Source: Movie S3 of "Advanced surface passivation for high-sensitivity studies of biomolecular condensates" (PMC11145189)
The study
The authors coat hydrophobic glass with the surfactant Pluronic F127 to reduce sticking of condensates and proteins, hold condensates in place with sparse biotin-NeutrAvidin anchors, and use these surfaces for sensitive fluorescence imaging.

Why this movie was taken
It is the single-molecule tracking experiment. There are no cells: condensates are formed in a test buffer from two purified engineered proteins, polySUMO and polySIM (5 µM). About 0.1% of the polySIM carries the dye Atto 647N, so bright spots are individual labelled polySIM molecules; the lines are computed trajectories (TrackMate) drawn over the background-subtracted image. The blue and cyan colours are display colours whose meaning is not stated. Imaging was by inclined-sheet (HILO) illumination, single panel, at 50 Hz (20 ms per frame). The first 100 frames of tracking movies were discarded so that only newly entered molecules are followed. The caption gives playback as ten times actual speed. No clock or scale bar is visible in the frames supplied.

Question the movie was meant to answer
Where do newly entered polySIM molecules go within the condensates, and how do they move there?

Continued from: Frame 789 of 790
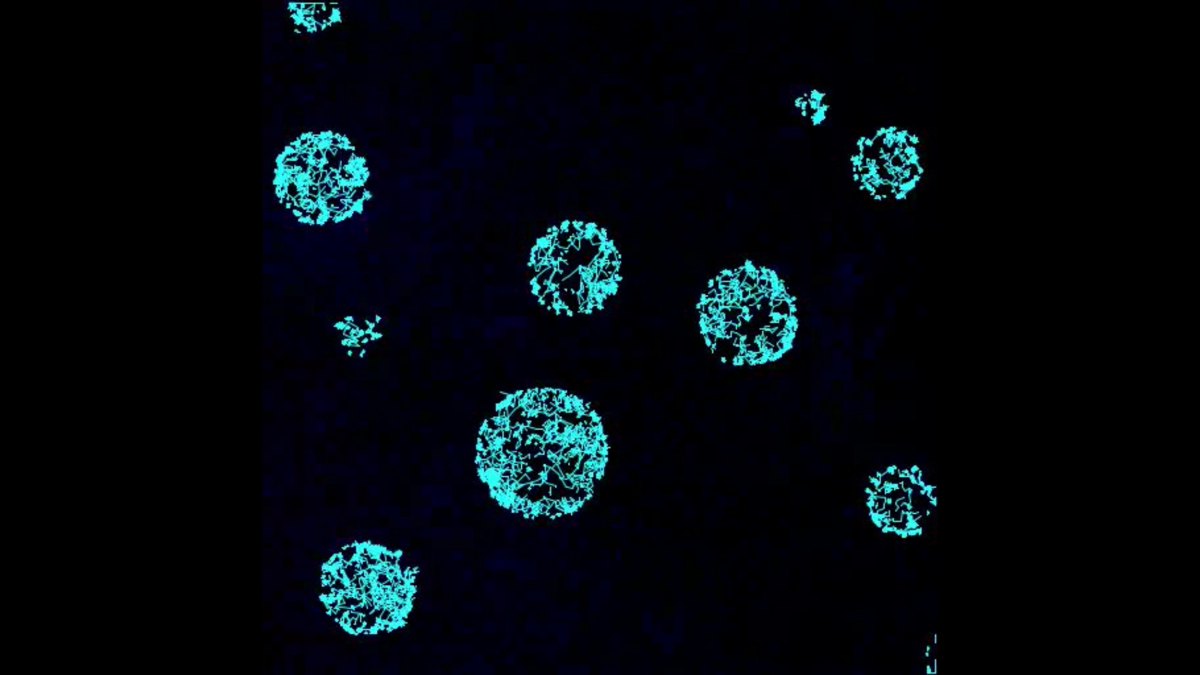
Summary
PolySUMO and polySIM hold together through many weak SUMO–SIM contacts (15–20 µM each in a related polySUMO–polySIM study, PMC10859935), forming a dense but rearranging network. Rare labelled polySIM chains report motion within it. Each movie frame spans several 20 ms exposures, because paths of many steps appear whole between neighbouring frames. If the file plays at the usual 25–30 frames per second, the caption's tenfold speed makes the run roughly 4–5 minutes.

At the start (frame 3), scattered polySIM molecules gave mostly tight tracks. By frame 137, accumulated tracks outlined round condensates: several were mainly rings, while the largest already had long interior paths. By frame 437, polySIM had roamed through the lower-left and upper-left condensates too, and a dense patch of confined roaming lay near the largest one's lower-left rim. By frame 537, long steps reached across part of the upper-central condensate's sparse middle. After about frame 600, labelled chains became rarer; the last tracks were mainly inside the upper-central and lower-left condensates.

Condensates stayed in place without visible growth or fusion, and the buffer between them remained nearly trackless. Release and rebinding of contacts probably explains the mixture of holding and roaming, but binding itself was not seen. In another condensate, molecules likewise switch between confined and mobile states (PMC10264073).

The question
The movie answers much of this. PolySIM reaches both edges and interiors: frame 137 shows rings beside a well-explored interior, and frame 437 shows interior paths in condensates that had looked hollow. Motion is mixed. The study's companion movies split the same tracks: immobile ones line the condensate surfaces, with a few inside, whereas mobile ones spread through the interior without a strong rim. Projection could sharpen a ring, but it would act on both classes, so holding at the surface is probably real.

Entry routes remain unclear, since few paths can be followed from buffer through surface to interior. Accumulated tracks hide order and current occupancy, and fast molecules escape tracking. Some early molecules may be unbleached residents rather than newcomers. Diffusion rates and dwell times need the track data.

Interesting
1. The upper-central condensate keeps a sparsely tracked middle through frame 789, despite the long steps at frame 531 and a few late paths: about 30% of its central region is covered, against almost 70% in the similar-sized lower-left one. SUMO sites there might be scarce or already occupied, or passage fast. Low confidence; the right-central one is equally sparse, so chance or optical sectioning could explain it. Test by labelling polySUMO, imaging several depths and comparing track density with simulated uniform binding.

2. The largest condensate has a dense patch near its lower-left rim by frame 437. It is about a sixth of the condensate's width and its tracks are classed as mobile, so polySIM may roam within a confined, site-rich pocket, as seen in nanodomains of FUS condensates (PMC12047979). Low to moderate confidence: one long-lived chain could produce it. Test by splitting tracks by time, mapping anchors and varying SUMO valency.

3. Visible polySIM falls in two stages: from about 20 spots per frame to about 7 by frame 40, then, after a long plateau, from about 8 to 2–3 after frame 600, when new tracks also slow to about a third. The first fall probably reflects bleaching of residents; the second could be depletion of labelled chains or a change of focus. Moderate confidence for the fall, low for its cause. Test by counting track starts at several laser powers, after dark pauses and with focus locked.

